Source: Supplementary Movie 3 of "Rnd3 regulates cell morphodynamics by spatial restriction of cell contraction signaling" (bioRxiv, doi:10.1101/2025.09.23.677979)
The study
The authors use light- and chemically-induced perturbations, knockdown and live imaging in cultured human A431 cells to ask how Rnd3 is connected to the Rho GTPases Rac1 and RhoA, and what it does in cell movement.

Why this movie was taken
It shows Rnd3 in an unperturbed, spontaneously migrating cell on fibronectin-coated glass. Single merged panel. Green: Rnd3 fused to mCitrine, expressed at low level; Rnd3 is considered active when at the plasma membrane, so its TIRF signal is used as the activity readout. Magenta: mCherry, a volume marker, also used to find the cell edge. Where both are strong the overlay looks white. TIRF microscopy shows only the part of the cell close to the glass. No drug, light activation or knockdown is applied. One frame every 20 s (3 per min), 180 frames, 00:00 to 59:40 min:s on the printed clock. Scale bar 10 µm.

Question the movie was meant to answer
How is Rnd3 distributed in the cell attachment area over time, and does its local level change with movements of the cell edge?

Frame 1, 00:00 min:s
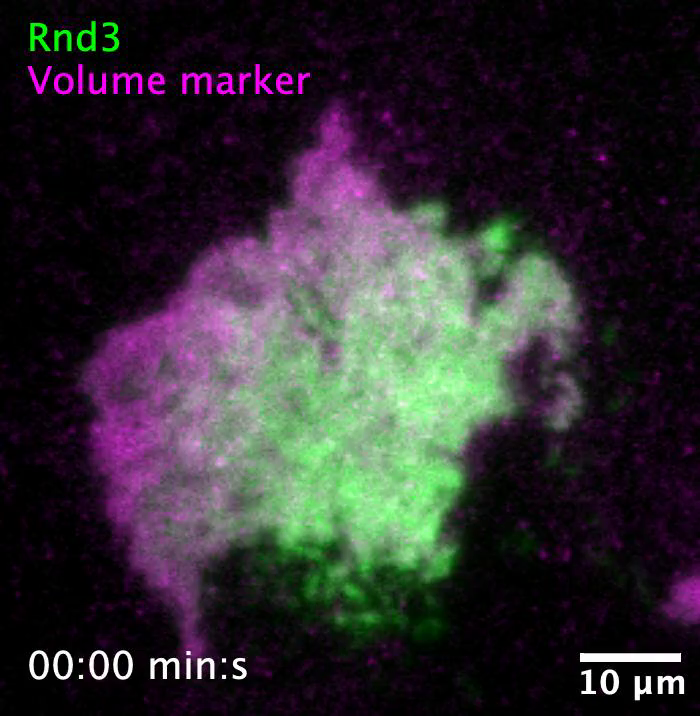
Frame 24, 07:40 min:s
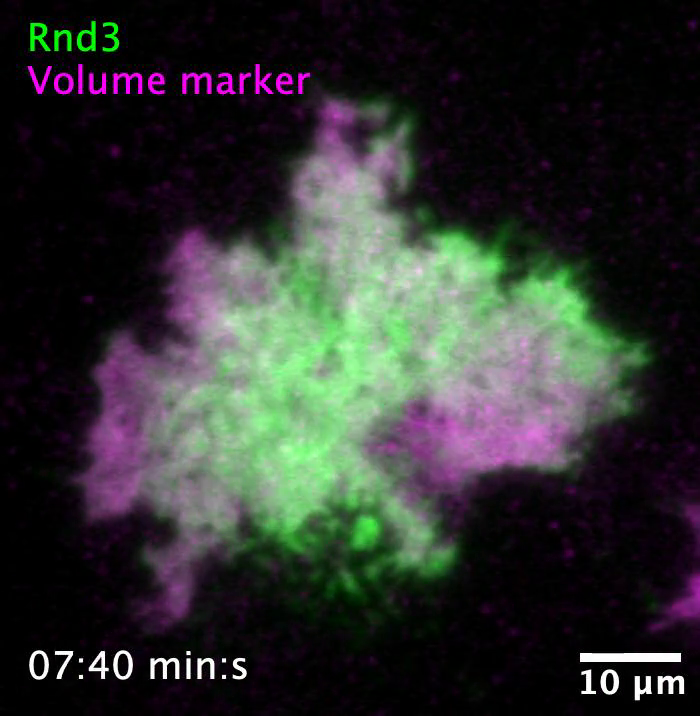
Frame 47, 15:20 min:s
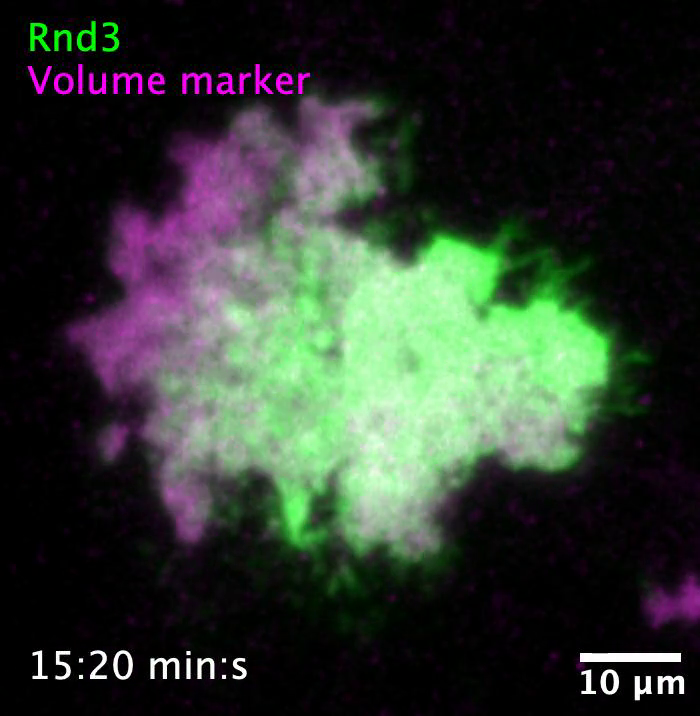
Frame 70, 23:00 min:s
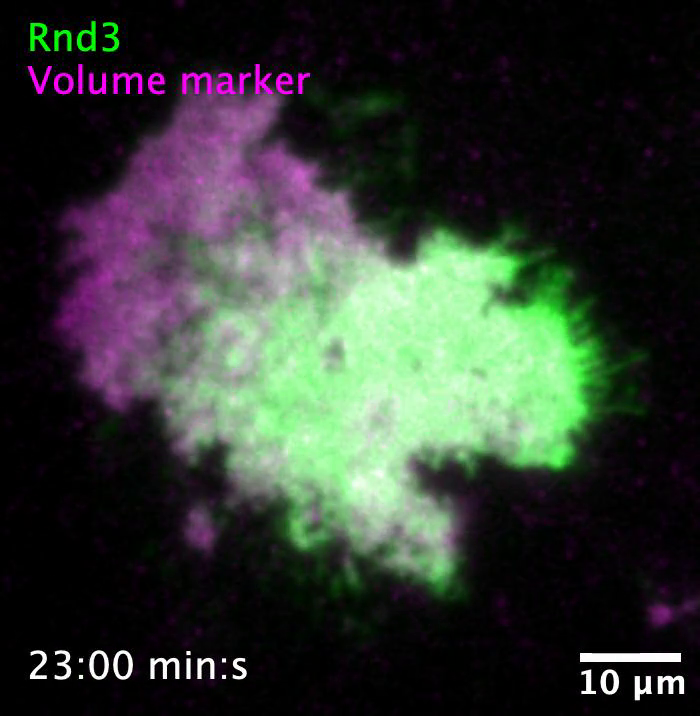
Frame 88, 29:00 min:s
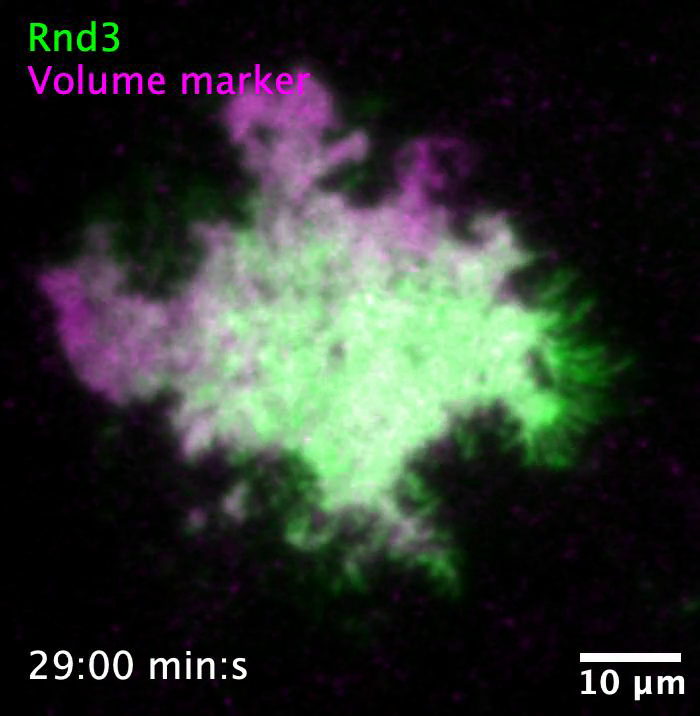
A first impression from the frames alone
Rnd3 rises across a whole withdrawing sheet, not only at its edge. Seen: after the Rnd3-poor fan stops advancing, its rim gains Rnd3 first (07:40-10:00). The whole sheet, well over 10 µm deep, then becomes almost uniformly Rnd3-rich by 13:20-15:20 and holds that level while the rim withdraws. An edge-local mechanism would predict a band. Inference: once contraction starts, Rnd3 is recruited over a domain, possibly as negative feedback on RhoA. The rim-first order suggests that the recruiting signal spreads inward. RhoA and myosin are not shown.

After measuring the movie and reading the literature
Rnd3 refills a stalled sheet, rim first
In one cell, the signalling protein Rnd3 returned across the full depth of a stalled protrusion, starting at its rim; within the fan the return spread inward over a minute or so, but deeper under the body its order mostly followed an earlier Rnd3-poor front that had moved in from the fan.

The evidence is one event in one cell, and the causes proposed for it could not be tested: neither Rac, RhoA, myosin nor an inert membrane-anchored marker was imaged with Rnd3.

The rise itself is real. In fan area covered throughout, green climbs from about 97 to 251 while the volume marker stays at 139-161 and the opposite half of the cell changes little. It reaches well over 10 um inward and begins at the rim. Two details need correction. Clipping makes the late sheet look more uniform and steadier than can be known, and most withdrawal accompanies the rise, with the rim nearly pausing later.

The first reader took the rim-first order as a sign of an inward signal. I first attributed all of it to a Rnd3-poor zone that travels about 20 um from fan to body at 3-3.5 um/min. A regional test does not support that in full. Within the fan, minimum Rnd3 occurs at similar times at all depths, yet the lag to recovery grows with depth; there the reader's inward spread stands. Under the body, the order mainly follows arrival of the Rnd3-poor zone, although with green alone a depth effect remains.

As that zone enters attached, Rnd3-rich body, green can fall threefold in about 40 s while the volume marker dips by a quarter and then overshoots. I read this as a membrane edge passing with a fresh sheet behind it; the sheet is inferred. A second episode in the same cell is weaker and lacks the rim-first lag. No large coherent front was found in Movie 5 or the control.

What spreads inward is unknown. The paper's Rac/PAK exclusion, relieved from the rim, would suffice: after Rac photoactivation ends Rnd3 returns in minutes and slightly overshoots. Contraction-driven recruitment remains possible. In Movie 5, retracting regions are enriched down to 8-12 um; in the main movie they barely exceed still ones. Against negative feedback, Rho inhibits Rnd3 in this paper, and ROCK phosphorylation moves it off the membrane.

The nearest known result is the source paper, which reports delayed edge enrichment in retraction and shows the bright fan without comment. What remains new is its depth, its order and the inward front, in one event. Ventral waves are known elsewhere. More cells, a Rac sensor and an inert membrane anchor would decide.

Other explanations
1. Reader's model: contraction recruits Rnd3 and a signal spreads inward from the rim (about 30%, raised after). For: lag grows with depth in the fan; rise concurrent with withdrawal; overshoot; Movie 5 median ratio at 8-12 um 1.26 retracting, 1.06 still, 0.95 protruding. Against: order in the inner part mainly follows the front; main movie retracting and still edges barely differ (1.05 vs 1.02 at rim, 1.11 vs 1.07 at 8-12 um) while protruding edges are low (0.65 at rim); Rho inhibits Rnd3 in the paper, weakly and transiently. A rim-to-centre spread of Rac release would give the same fan pattern; RhoA and ROCK untested.
2. Folding, thickness or closer contact as main cause (about 10%). For: the falling mCherry denominator exaggerates the rim ratio; soluble mCitrine cannot control for membrane area; the control movie also has a weak negative correlation (rho -0.16 at rim, CI -0.27 to -0.08). Against: green rises about 2.5-fold with mCherry change of 10-15%; control at 8-12 um is -0.03 versus -0.43 in Movie 5, but only -0.18 in the main movie.
3. Signalling or actin wave, no physical front, in the inner part (about 10%). Against: mCherry gap. Texture memory ambiguous: swept 0.26 vs unswept 0.47 (f15-f31), 0.33 vs 0.39 (f18-f34).
4. Bleaching, gain, clipping: rejected for the rise, accepted for much of the apparent uniformity.

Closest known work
Nearest: the source preprint (opened): same cell, delayed edge enrichment in retraction, Rac/PAK removal and recovery. Left as new: depth and order of the refill, and the inward front, in one event.
PMC10724141 (Nanda 2023, opened by keyword): Rac then Rho in protrusion-retraction cycles, same lab; no Rnd3 in passages returned.
PMC3206032 (opened by keyword): ventral actin/integrin waves, 1.61+/-1.06 um/min, defined as independent of the cell edge; no Rnd3 seen; our front starts from a fan and is faster.
PMC11378911 (opened by keyword): Rho in retractions, delayed myosin with strongest correlation 5-8 um deep; different proteins.
PMC3690454 (opened by keyword): ROCK/PKC phosphorylation and 14-3-3 move Rnd3 off the membrane, predicting loss rather than gain under high ROCK.
PMC7380942 (search abstract only): RhoGTPase waves; no Rnd3 mentioned.

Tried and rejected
Fixed delay behind the front everywhere: rejected by the regional test. Pooled lag-depth correlation: misleading because it mixes fan, inner part and upper body. A trough-to-rise lag is positive by construction, so only its depth dependence was used. Clipping as cause of the rise: rejected. Fixed camera seam for the straight boundary: unlikely, as the steepest column drifts (green 346 to 342, red 359 to 345), not formally excluded. Texture memory: inconclusive. Event detector: the main event is largest (192 um2) but its own space-time fit is loose (R2 0.36), and the control has small coherent events (36 um2, R2 0.64; 27 um2, R2 0.65) and one incoherent 84 um2; Movies 4 and 5 are noisy, so no rates are claimed. Movie 8 as proof of inward Rac: rejected; the patch reaches 14-15 um deep but its centroid moves mainly along the edge.

